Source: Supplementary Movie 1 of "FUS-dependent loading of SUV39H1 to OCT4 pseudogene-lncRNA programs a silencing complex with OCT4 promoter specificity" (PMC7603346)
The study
The authors ask how a long noncoding RNA made from an Oct4 pseudogene (mOct4P4) acts on its parental gene, Oct4, in mouse embryonic stem cells, and whether a human counterpart acts similarly. One approach is CRISPR interference: dCas9-HA-KRAB is stably expressed with or without a guide RNA aimed at the mOct4P4 promoter.

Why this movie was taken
It is the control for a functional differentiation test. The cells express dCas9-HA-KRAB without the guide RNA ("dCas9 empty"). Embryoid bodies were started from 300 cells in hanging drops for 3 days without leukemia inhibitory factor, then moved to adherent dishes to see whether contractile cardiomyocyte structures form. Single panel, apparently transmitted light, with no fluorescent marker described; dark areas are probably thicker tissue. The day of filming, frame interval, magnification and scale are not given. The file has 562 frames.

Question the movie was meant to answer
Does any part of this differentiated control culture move by itself, and if so where and with what timing?

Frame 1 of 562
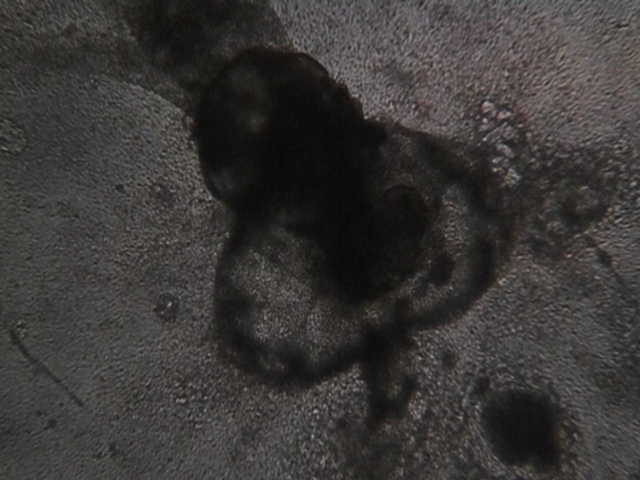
This culture is an embryoid body made from mouse embryonic stem cells that has settled on the dish and spread. Its densest core blocks the transmitted light, which fits many stacked cell layers. Below and beside the core, paler lobes bounded by thick dark rims look like cysts, probably fluid-filled cavities walled by epithelium, and a granular carpet of outgrown cells surrounds the whole mass. A separate small, dense aggregate lies nearby.

From other work, removing leukemia inhibitory factor lets stem cells shut down Oct4 and leave pluripotency, and aggregation helps them form derivatives of all three germ layers. Some mesoderm becomes cardiomyocytes, whose pacemaker-like cells fire spontaneously; gap junctions spread each action potential, calcium enters and is released from internal stores, and sarcomeres shorten together, tugging on attached tissue.

These control cells carry dCas9-HA-KRAB without a guide, so the repressor is not directed to the mOct4P4 promoter and the pseudogene RNA should still be made. The test is whether such cells can exit pluripotency far enough to build working heart muscle. The complex architecture suggests advanced differentiation, but nothing here identifies cardiomyocytes, and a single frame cannot show beating. Rhythmic, local deformation that returns to rest would be the evidence.

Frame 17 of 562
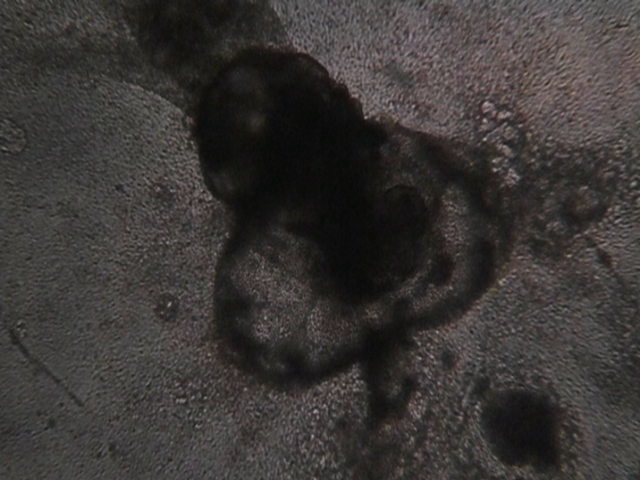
The embryoid body stays mechanically quiet over this short stretch. The dense core, the cyst walls and the cluster of rounded cells beside the larger mass all keep their relative positions and outlines, and the surrounding outgrowth is not tugged inward. The slight changes in tone and graininess affect attached cells and tissue alike without displacing them, so they are better read as a recording effect than as contraction.

This does not rule out heart muscle. Cardiomyocytes in young cultures often rest between beats while pacemaker-like cells slowly depolarize toward threshold, so a stretch of only 17 frames could fall entirely within such a pause. Equally, this tissue may contain no working muscle, or a small contracting patch may be hidden inside the opaque core. The still outlines do provide a resting shape against which any later local shortening and recoil can be judged.

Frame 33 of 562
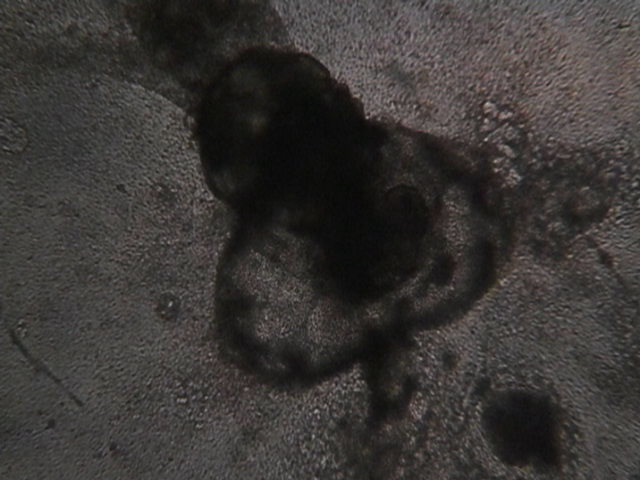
The embryoid body contracts once, early in this interval, and returns to rest. The rounded lobe and the lower core begin to move at about frame 19, reach their greatest displacement at 21 and are nearly back by 24. They move together away from the smaller cyst's outer wall, so the pale gap beside the lobe widens and then closes. The streaks where the core meets the larger cyst shift sideways in the same beat, while the rounded cells outside and the separate aggregate do not.

A local pull that reverses within about six frames fits cardiomyocytes firing together: calcium triggers sarcomere shortening, then is cleared, and stretched tissue restores the shape. The lobe travels only about a twentieth of its own width, probably because the thick core and attached tissue resist. One cycle gives no rhythm, and nothing labels the cells as muscle.

The slide near frames 30 to 34 carries outgrowth and aggregate along with the embryoid body, so the dish or camera moved and no tissue pulled.

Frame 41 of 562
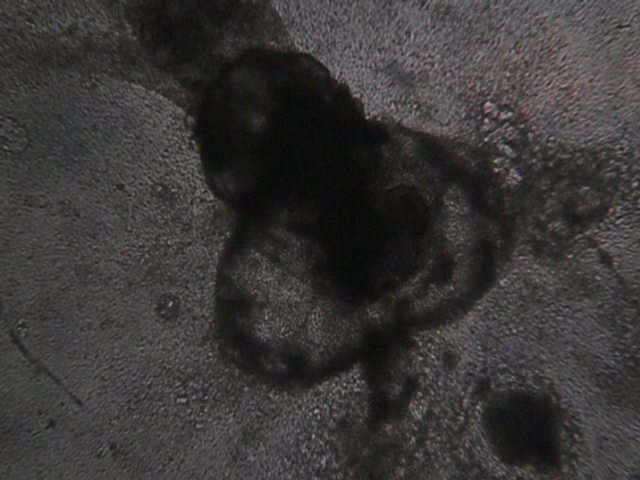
The embryoid body rests between contractions. The rounded lobe, the core's lower edge and the streaked junction with the larger cyst keep their places relative to one another, and the rounded cells and outgrowth beside them change only in graininess. The core's margin moves no more than the outgrowth next to it, so no weak pull through the core is needed to explain it.

If cardiomyocytes made the earlier twitch, they have now cleared their calcium and lie slack while pacemaker-like cells drift back toward threshold. The tissue has settled at the same shape as before that twitch, as expected of elastic recoil rather than plastic slippage. These nine frames are short, so they show a pause but not how long it lasts.

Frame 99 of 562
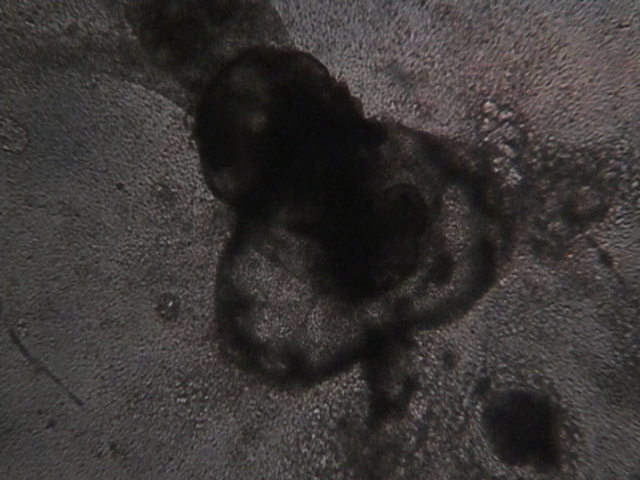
The embryoid body beats twice in this interval, with a long rest between. The rounded lobe and lower core pull away from the smaller cyst's outer wall and recoil, with peaks at frames 61 and 97. At frame 99 they are still on their way back, somewhat under halfway displaced. The small aggregate and marks on the dish do not take part.

Both beats repeat the site and direction of the twitch at frame 21 and reach nearly the same size, which favours one fixed patch of coupled cardiomyocytes recruited as a unit each time. Each displacement lasts about six or seven frames, so the muscle is slack for most of the cycle.

Peaks at 21, 61 and 97 lie 40 and 36 frames apart. That spacing suggests a pacemaker: cells that depolarize slowly between beats and trigger their neighbours through gap junctions would give it. Chance slippage would not. The cells' identity remains inferred.

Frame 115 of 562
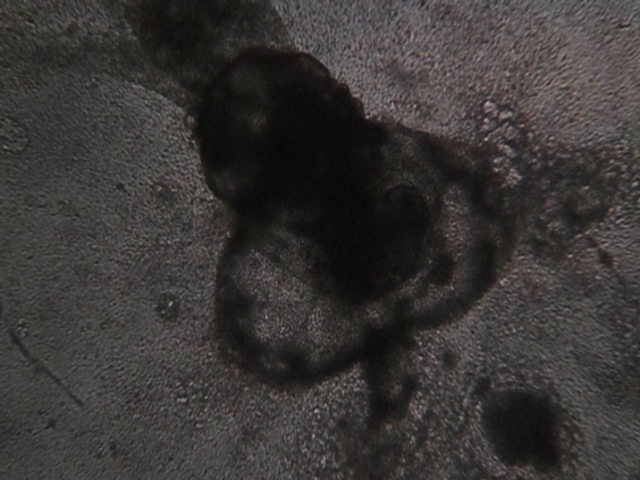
The embryoid body finishes relaxing and then rests. The rounded lobe and lower core, still partly displaced at frame 99, settle back toward the smaller cyst's outer wall by about frame 101 and hold there through frame 115. The smaller cyst's outer wall, the separate aggregate and the dish marks keep their places.

The slow part of each beat is therefore the pause, not the movement. Sarcomeres probably let go as calcium is pumped back into stores or out of the cell, and the stretched core and cyst wall return the lobe to its resting place, since muscle cannot push it back. During the quiet that follows, the lobe keeps the same position for about 14 frames. Frame 115 thus shows the resting shape, with no sign of a new pull; on the spacing so far, none is due yet.

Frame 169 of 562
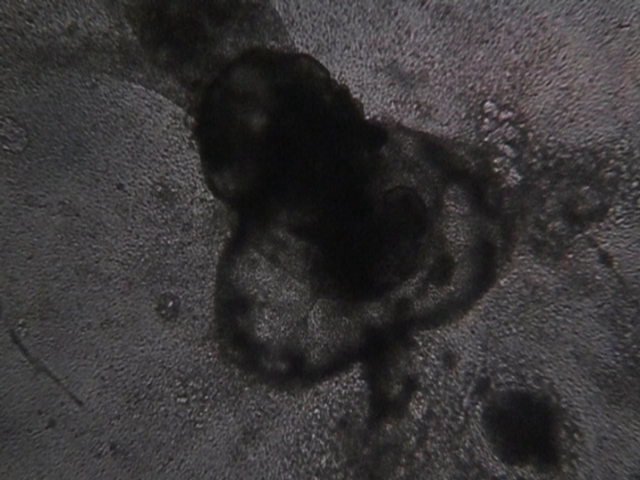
The embryoid body beats once in the middle of this interval and starts another beat at its end. The rounded lobe and lower core pull away from the smaller cyst's outer wall, peak at frame 137 and are back by about 141, then rest. At frame 169 they are moving again, about two fifths of the way to a full displacement. At this moment the lobe's motion is mainly toward the larger cyst, and the streaks where that cyst meets the core have moved further along their course than the lobe has.

The peak at 137 comes 40 frames after the one at 97, so the rhythm continues and slippage is now an unlikely cause. A patch of coupled cardiomyocytes, triggered by its own pacemaker-like cells, is the simplest source.

The outgrowth and small aggregate stay still, so the force remains within this mass. The streaks leading the lobe suggests that shortening begins near the larger cyst, though a thin wall could also simply yield first.

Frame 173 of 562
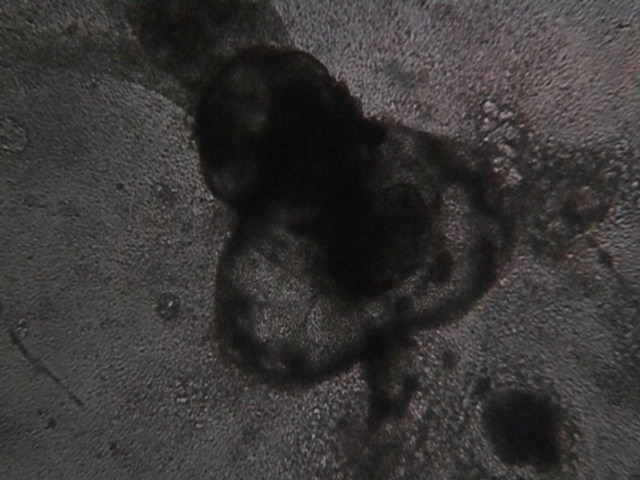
The embryoid body reaches the peak of this contraction and begins to relax, all within four frames. The rounded lobe and lower core are furthest from the smaller cyst's outer wall at about frame 171. By frame 173 they have started back but are still about three quarters displaced. Along the way the lobe's path turns from the larger cyst toward the core's far end, so the tissue follows a small loop and does not slide along one line.

Such a turn fits shortening that spreads through the mass: tissue beside the larger cyst pulls first, then the core takes up the load. Conduction through gap junctions could produce this order, and so could force passing through stiff tissue with a delay; the movement alone cannot separate them.

The peak follows the one at frame 137 by 34 frames, the shortest gap so far, so the pacing varies by a few frames. The separate aggregate, the dish mark and the outgrowth stay in place.

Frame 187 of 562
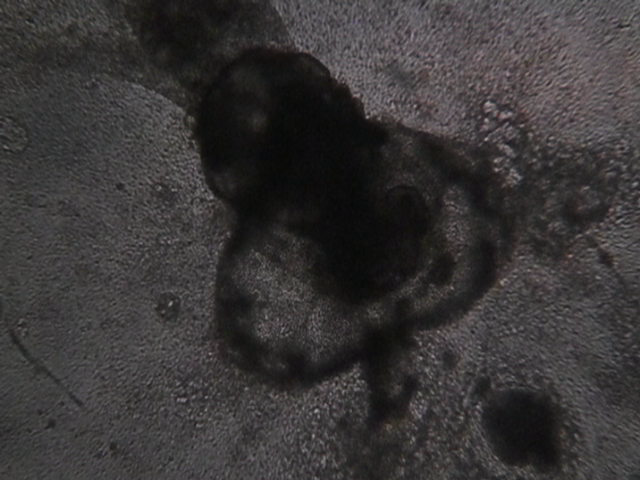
The embryoid body relaxes and returns to rest; no new contraction begins. The rounded lobe and lower core lose most of their displacement by frame 175, are at rest by about 176, and stay there through frame 187. The pale gap to the smaller cyst's outer wall closes to its resting width. The rounded cells outside, the separate aggregate and the dish mark stay put.

This completes a full cycle of pull and return in about seven frames, with the fall a little slower than the rise. In heart muscle that asymmetry is usual, because calcium arrives in a burst but must be pumped away before the sarcomeres release. Here passive recoil of thick tissue could add to the delay.

The lobe's position at frame 187 is therefore the resting one, and its motion toward the smaller cyst's outer wall is recoil. Pacemaker-like cells are probably depolarizing slowly during this quiet stretch.

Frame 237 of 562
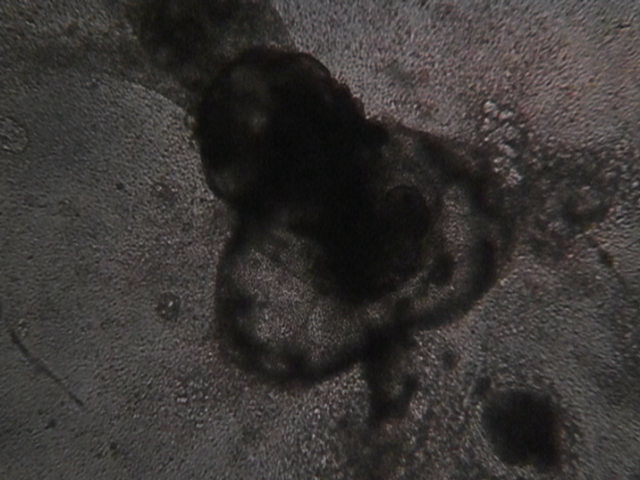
The embryoid body beats once and is at rest again by frame 237. The rounded lobe and lower core start to pull away from the smaller cyst's outer wall at about frame 206, peak at 208 and are back by about 212. The peak comes 37 frames after the one at 171, and its size matches the earlier beats.

From about frame 211 to 220 everything in view slides slightly and comes back, outgrowth and separate aggregate included, so this is a nudge of the dish or camera and no second contraction. The beat stands apart from it because the lobe moved relative to its neighbours.

Peaks at 97, 137, 171 and 208 give gaps of 40, 34 and 37 frames. Slow but steady pacemaking by a small coupled group now fits better than sporadic firing. The constant size suggests that the same cells are recruited each time, although their identity as cardiomyocytes is still inferred.

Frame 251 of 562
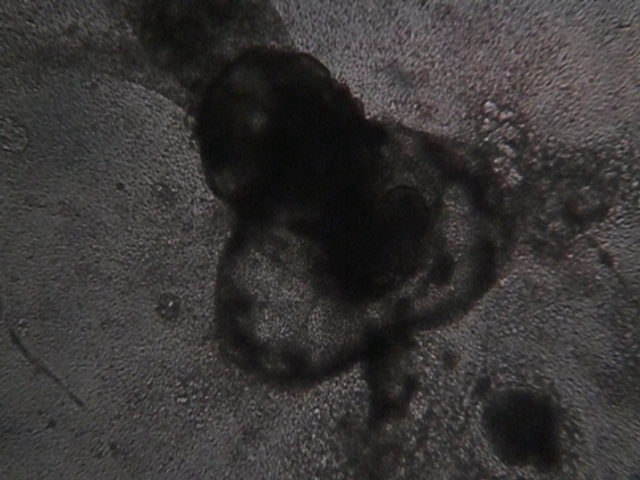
The embryoid body beats once in the middle of this interval and ends where it began. The rounded lobe and lower core leave their resting place at about frame 242, reach their greatest displacement at 245 and have returned by about 249. The smaller cyst's outer wall barely moves, and the rounded cells and outgrowth beyond it are not pulled.

The streaks across the larger cyst move with this beat and slightly ahead of the lobe, so their changing sharpness is at least partly mechanical: the tissue there is being shifted and folded by the pull. That places the earliest visible motion where the core meets the larger cyst.

The peak lies 37 frames after the one at 208, the same gap as before it. Such evenness favours one dominant group of pacemaker-like cells that resets after every beat and captures the rest of the muscle through gap junctions.

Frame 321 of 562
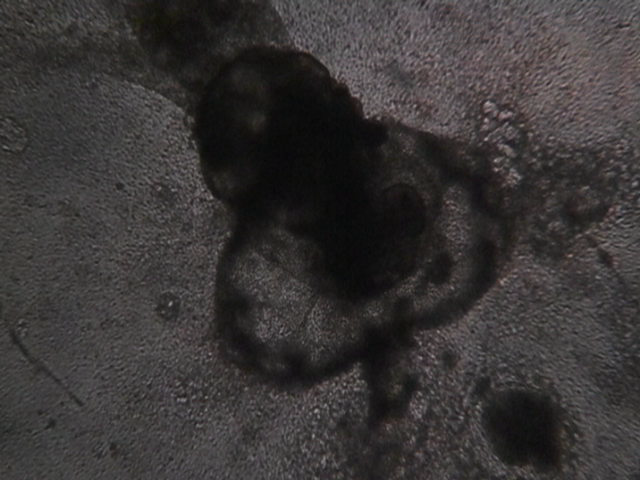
The embryoid body beats once during this interval and is at the peak of another beat at its end. The rounded lobe and lower core pull away from the smaller cyst's outer wall and recoil around frame 282, rest for about 30 frames, and by frame 321 are close to full displacement again. The lobe has moved toward the core and the larger cyst, and the pale gap beside it is wide.

The two peaks follow their predecessors by 37 and 39 frames, so no beat is skipped. The repeated site, direction and size favour a fixed patch of coupled cardiomyocytes near the junction, captured by one pacemaker-like group.

The lobe shifts much further than the smaller cyst's outer wall, and the rounded cells beyond that wall and the separate aggregate show no pull. Muscle force is therefore largely absorbed inside the embryoid body, probably by its compliant cyst cavities and by attachments around its rim.

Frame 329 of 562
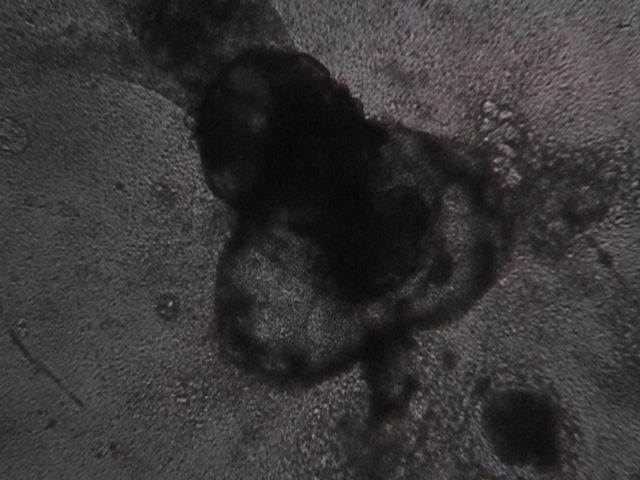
The embryoid body relaxes from the beat that peaked at frame 321 and then rests. The rounded lobe moves back toward the smaller cyst's outer wall and narrows the pale gap, while the core's lower edge settles toward the cysts. Most of the return is done within about three frames, and the tissue then holds. The rounded cells beyond the wall and the separate aggregate stay put.

A local pull that reverses fast and then rests fits coupled cardiomyocytes: calcium probably falls, sarcomeres release, and stretched tissue restores the shape. The streaks across the larger cyst return with the lobe and start back slightly before it, in the same order in which they moved during the pull. The region that shortens first therefore also seems to let go first, as expected if each part contracts for about the same time after being triggered. Muscle identity is still inferred.

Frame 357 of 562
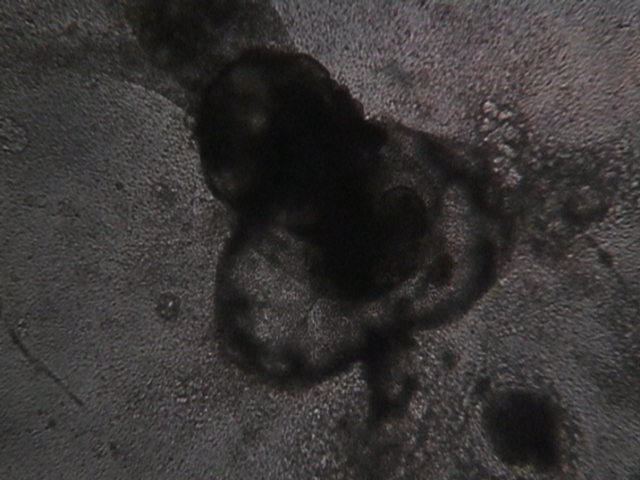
The embryoid body rests for most of this interval and begins a new beat at its end. The rounded lobe and lower core hold steady until about frame 356. At frame 357 they are about halfway to full displacement, the lobe lies nearer the core, and the pale gap to the smaller cyst's outer wall is wider. The streaks across the larger cyst have already moved further along than the lobe, keeping the order seen in earlier beats. The rounded cells outside and the separate aggregate stay put.

The onset comes 39 frames after that of the previous beat, within the spread of gaps seen so far. The tissue is nearly motionless between beats, so the interval is probably set electrically, by slow depolarization of pacemaker-like cells toward threshold, and not by slow mechanical recovery. The muscle itself was slack and ready long before it was triggered again.

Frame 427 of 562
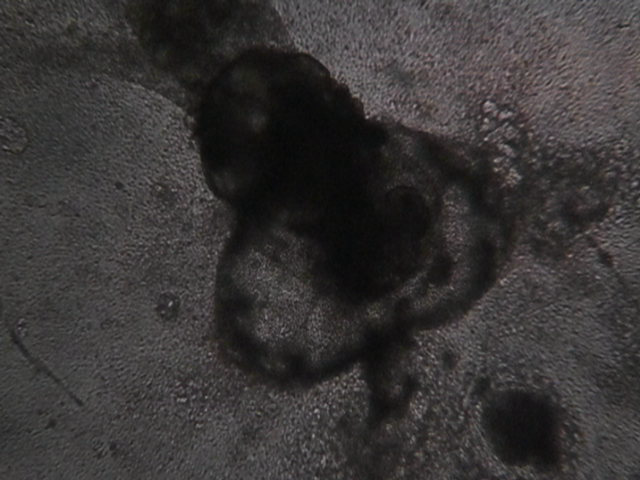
The embryoid body completes one beat, rests, beats again and is at rest at frame 427. The first pull peaks at frame 359 and has recoiled by about 363. The second starts at about 396, peaks at 399 and is over by about 403. In both, the rounded lobe and lower core move away from the smaller cyst's outer wall and return, while the rounded cells beyond it and the separate aggregate do not shift.

The peaks fall 38 and 40 frames after their predecessors. The quiet near frame 392 lies shortly before a beat that arrives on time, so it is an ordinary rest and no failed beat.

Unchanged size over many cycles suggests that the patch neither tires nor loses cells from its coupled group. In heart muscle that means calcium stores refill fully between beats, which a rest lasting about five sixths of the cycle would probably allow.

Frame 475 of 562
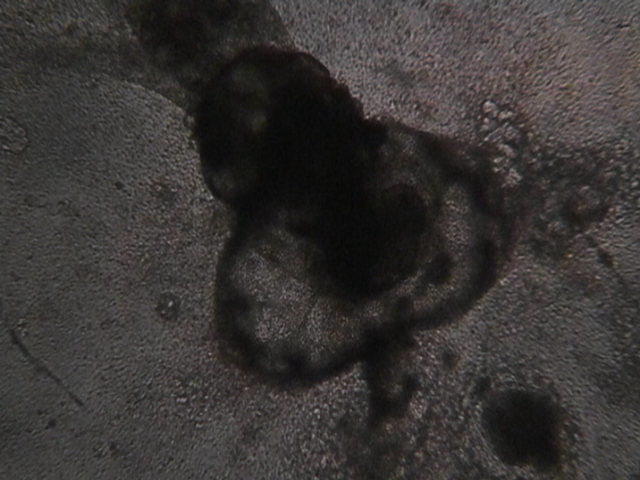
The embryoid body beats once in this interval and is at the peak of another beat at its end. The rounded lobe and lower core pull and recoil around frame 438, rest again, and by frame 475 are close to full displacement. The lobe has shifted toward the core, the pale gap to the smaller cyst's outer wall is wide, and the core's lower edge has drawn up. The rounded cells outside and the separate aggregate stay put.

The gaps from the previous peaks are 39 and 37 frames, so the rhythm holds. The sharpening of the streaks across the larger cyst earlier in the interval belongs to the beat at 438, when the lobe moved too.

Site, direction and size are the same as before, which favours one fixed patch of coupled cardiomyocytes following its own pacemaker-like cells. Small differences in gap length are usual for spontaneous pacing, because the time taken to drift to threshold varies from beat to beat.

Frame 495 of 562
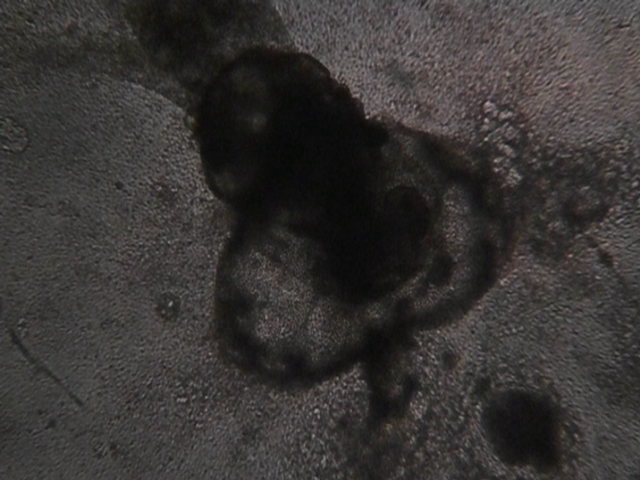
The embryoid body relaxes from the beat that peaked at frame 475 and then rests. The rounded lobe settles back toward the smaller cyst's outer wall, narrowing the pale gap, and the core's lower edge drops toward the cysts. The return is nearly complete by about frame 479, and the tissue then holds through 495. The rounded cells beyond the wall and the separate aggregate stay put.

Muscle can pull but not push, so the lobe's return probably depends on elastic recoil: sarcomeres let go, and titin, matrix and the stretched cyst wall restore the shape. Recovery to the same place after each beat shows that little of the deformation is lost to creep.

The quiet that follows is the expected pause. Peak-to-peak gaps so far run from 34 to 40 frames, so the next peak is due between about frames 509 and 515. Rest much beyond that would point to a skipped beat.

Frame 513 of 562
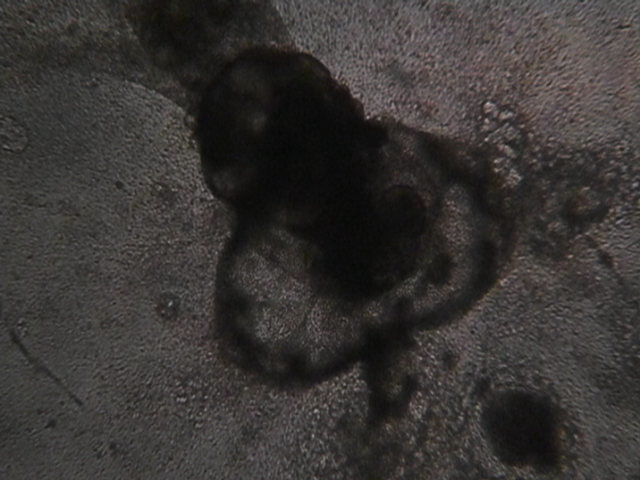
The embryoid body beats on schedule. The rounded lobe and lower core rest until about frame 510 and are fully displaced at 513. The lobe has moved toward the core, the pale gap to the smaller cyst's outer wall is wider, and the core's lower edge has drawn up. The whole view has also begun to slide slightly, but the lobe moves relative to the wall, rounded cells and aggregate around it, so the force is again local.

The peak comes 38 frames after the one at 475, close to the middle of the earlier range. A prediction met this closely favours a true rhythm set by pacemaker-like cells that depolarize slowly between beats and drive coupled cardiomyocytes. Irregular firing would not hold to it.

The rise takes only about three frames. Such a quick rise across the lobe and core implies that many cells are triggered nearly together, as gap junctions would allow.

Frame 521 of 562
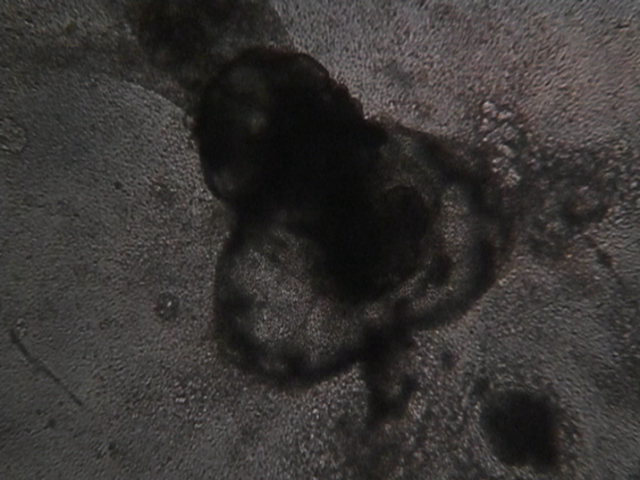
The embryoid body relaxes from the beat at frame 513. The rounded lobe moves back toward the smaller cyst's outer wall, the pale gap narrows, and the core's lower edge settles toward the cysts. Most of the return is done by about frame 516, and the tissue is at rest by 521. The whole view is still sliding a little, carrying the outgrowth and separate aggregate along, but it cannot account for the lobe's motion relative to its neighbours.

Such quick release probably reflects calcium clearance in coupled cardiomyocytes, with stretched tissue restoring the shape. The displaced phase lasts about six frames of a cycle of about 38, so the muscle is slack for roughly five sixths of the time. This resembles working heart muscle under a slow pacemaker more than a sustained contracture or a slow wave of smooth-muscle-like shortening. Without a marker, the cell type remains inferred.

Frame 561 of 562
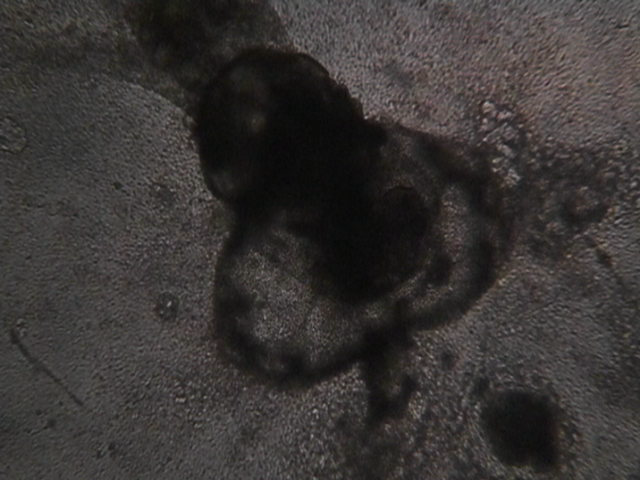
The embryoid body beats once more and ends at rest. The rounded lobe and lower core leave their resting place at about frame 550, peak at 552, are still partly displaced at 554 and have returned by about 557. The pale gap beside the lobe widens and closes as in every earlier beat, and the rounded cells outside are not tugged.

This peak comes 39 frames after the one at 513. It brings the count to fifteen beats, none skipped, with gaps of 34 to 40 frames and a mean of 38. So steady a rhythm, at one site and with nearly constant size, is what a patch of coupled cardiomyocytes following one pacemaker-like group would produce.

These control cells have therefore built tissue that contracts rhythmically by itself, which implies that at least some have left pluripotency and matured into working muscle. Heart muscle is much the likeliest kind, but no marker here names it.

